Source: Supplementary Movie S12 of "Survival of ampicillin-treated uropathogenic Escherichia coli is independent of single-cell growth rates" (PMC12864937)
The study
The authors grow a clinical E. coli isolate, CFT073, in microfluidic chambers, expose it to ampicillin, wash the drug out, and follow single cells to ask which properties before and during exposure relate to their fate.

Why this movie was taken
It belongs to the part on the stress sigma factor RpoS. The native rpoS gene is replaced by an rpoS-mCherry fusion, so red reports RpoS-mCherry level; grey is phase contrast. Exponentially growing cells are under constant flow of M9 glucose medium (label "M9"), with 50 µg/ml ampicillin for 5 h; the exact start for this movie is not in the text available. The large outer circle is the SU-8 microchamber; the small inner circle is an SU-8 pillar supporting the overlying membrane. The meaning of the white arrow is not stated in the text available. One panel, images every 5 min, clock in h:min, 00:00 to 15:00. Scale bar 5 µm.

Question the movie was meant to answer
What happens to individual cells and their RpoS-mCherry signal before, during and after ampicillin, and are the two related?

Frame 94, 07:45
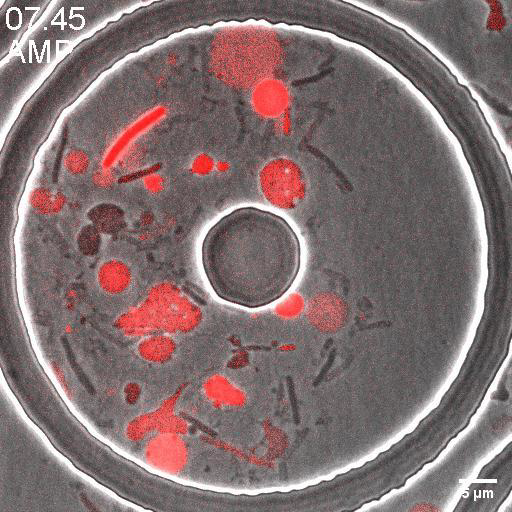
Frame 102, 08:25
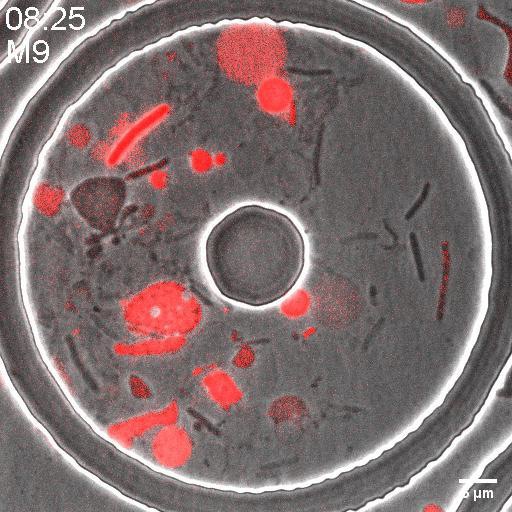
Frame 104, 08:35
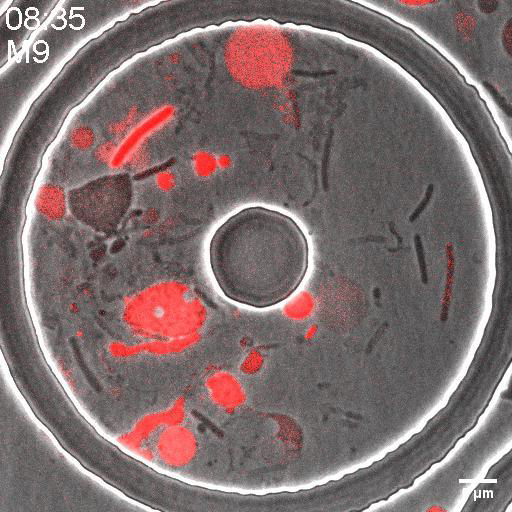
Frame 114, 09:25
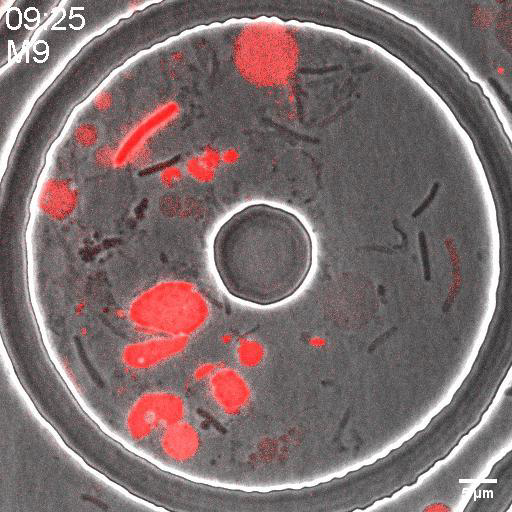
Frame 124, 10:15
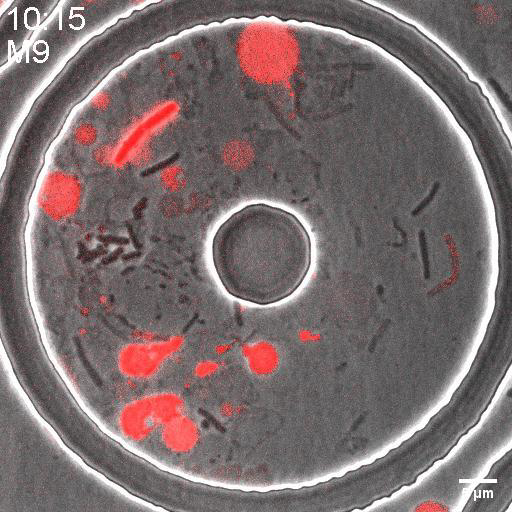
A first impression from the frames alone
A pale disc read as a leaking remnant re-brightens to near saturation and survives for almost seven hours. Seen: a pale disc about 9 µm across appears by 07:30 when an RpoS-high body disappears. Its RpoS-mCherry then rises steadily through 08:05, 08:35 and 09:00, is near the top of the display by 09:25, and stays high until the colony pushes it along the wall at 14:05-14:20. Its diameter does not shrink enough to explain the rise by concentration. This contradicts my reading of this disc as a diluted, dying remnant. Inference: the cell swelled abruptly, stayed or became sealed again, and kept making or retaining RpoS-mCherry without regrowing. Fusion with a bright neighbour is an alternative.

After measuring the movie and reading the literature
One burst bacterial body keeps reddening
In one ampicillin-treated chamber, a bacterium swelled abruptly into a large pale bag that kept its red reporter for almost seven hours, and its total red signal rose about 1.7-fold in the first 95 minutes; why it rose was not tested.

First, what could not be tested: no translation block, membrane dye or raw data exist here, so why the disc brightens, whether it is sealed and whether it is alive remain open.

What is seen is one disc. Between frames 89 and 90 (07:20-07:25, under ampicillin) a bright body at the upper wall disappears and a pale disc about 9-10 µm wide, almost invisible in phase, lies beside its place. A stage jump falls in the same interval, so the link is likely rather than shown. With the touching neighbour masked, mean red rises from 65 to 136 by 09:00 while diameter falls from 73 to 66 pixels; integrated red rises 1.67-fold, assuming a linear display. About 65% of that comes before the drug is removed. Afterwards integrated red falls about 16% by 12:50, and the continued brightening is mostly shrinkage near the display ceiling. Background does not rise. Integrated red shows no step when the touching neighbour vanishes at frame 103 or the other bright body at frames 94-95, so fusion is disfavoured. The first reader's observation holds, with the true rise limited to about 95 minutes. 'Survives' holds only for the body: it keeps its red until about 14:20 and does not visibly regrow.

It is not a rule. Of four pale discs picked by eye in this movie, three rose and one faded. Among isolated, initially unsaturated round bodies, 8 of 12 rose in this movie, 8 of 12 in the ptolC-mCherry movie and 0 of 4 in a YFP movie. Pale bodies alone rose in 1 of 3 in ptolC-mCherry, so the burst-type case is not established elsewhere. The census phase score is unreliable near walls.

Late maturation of earlier-made mCherry is my preferred cause, at about 45%: the disc looks nearly empty, the rise decelerates, and blocked E. coli gain fluorescence this way. Continued accumulation is close behind (about 35%), because bodies scored phase-dark rise too (8 of 10 and 6 of 7), as does a phase-dark rod.

The source paper reports a slow RpoS-mCherry rise under ampicillin and Fig. 5a shows this disc at 486 and 726 min; the passages read do not discuss burst bodies. Other figures were not opened. PMC3796512 is the nearest known result; PMC12074638 is nearest in setting. What is new is one measured case and a caution: late red in a swollen remnant need not mean viability.

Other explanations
1. Continued RpoS-mCherry synthesis or reduced proteolysis in a sealed, non-dividing body (about 35%). For: phase-dark bodies brighten (8 of 10 S12, 6 of 7 S14), and the paper plots a slow rise under ampicillin (Fig. 5e). Against: this disc is almost phase-transparent, which only suggests little cytoplasm.
2. Shrinkage alone (under 5% for the early rise; main contributor after 09:00). Area falls 1.25-fold by f109, mean rises 2.1-fold.
3. Fusion with or transfer from bright neighbours (about 5%). Touching neighbour vanishes at f103: 439 to 427; the other at about f94-95: 351 to 349. Slow leakage from the clipped neighbour before f103 is not excluded.
4. Display, focus or stage artefact (about 5%). Background steady, another disc fades; but a stage jump falls at f89-90 and a non-linear display could change the fold value.
5. A different bright cell moved in (under 3%): disc followed frame by frame to f166.
6. Loss of self-quenching or dispersal of aggregates (about 5%): not testable here.

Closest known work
Nearest: PMC3796512 (opened, passages): in E. coli, fluorescence still rises after translation is stopped, attributed to chromophore maturation; mCherry sigmoidal; oxygen proposed as a modifier. Same: E. coli, mCherry, rise after arrest. Differs: chloramphenicol, bulk culture, no β-lactam burst.
PMC12074638 (opened, passages): E. coli RpoS-mCherry strain in a similar membrane chamber under ampicillin, L-form-like cells, fusion functionally impaired. Same: reporter, drug, morphology. Differs: RpoS-mCherry low in the exponential-LB cells described; no re-brightening burst body in passages read.
PMC8372035 (opened, passages): bulging, swelling, explosive lysis under β-lactams. Same: abrupt swelling. Differs: no reporter retention after lysis in passages read.
PMC12864937 (source, opened): slow RpoS-mCherry rise under ampicillin already reported.
PMC5802385 (title/abstract only): mCherry maturation in yeast.
LEFT AS NEW: one measured case of integrated red rising after abrupt swelling, with hours of retention; cause open.

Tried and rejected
Threshold segmentation merged the disc with its neighbour in f90-102, giving a false drop at f103; replaced by a masked fit. First census gave no output, rewritten. CENSUS WEAKNESS: phase was taken against a local ring, and the f75 disc scored -16 there but about 0 against distant background, so the census dark/pale split is unreliable near walls and haloes. It keeps only isolated round blobs, mixes clipped objects, and includes swelling bodies. Counts against a general rise: 4 of 12 in S12 (1.10, 0.92, 0.97, 0.97), 4 of 12 in S14 (0.91, 0.85, 1.17, 1.01), 4 of 4 in YFP (0.81-1.06). YFP is a weak contrast: n=4, different reporter and expression. Phase loss as necessary trigger: rejected (rod). Conservation of red from wall body to disc: not testable; measured sum about 143 thousand (clipped) against 274 in the disc.

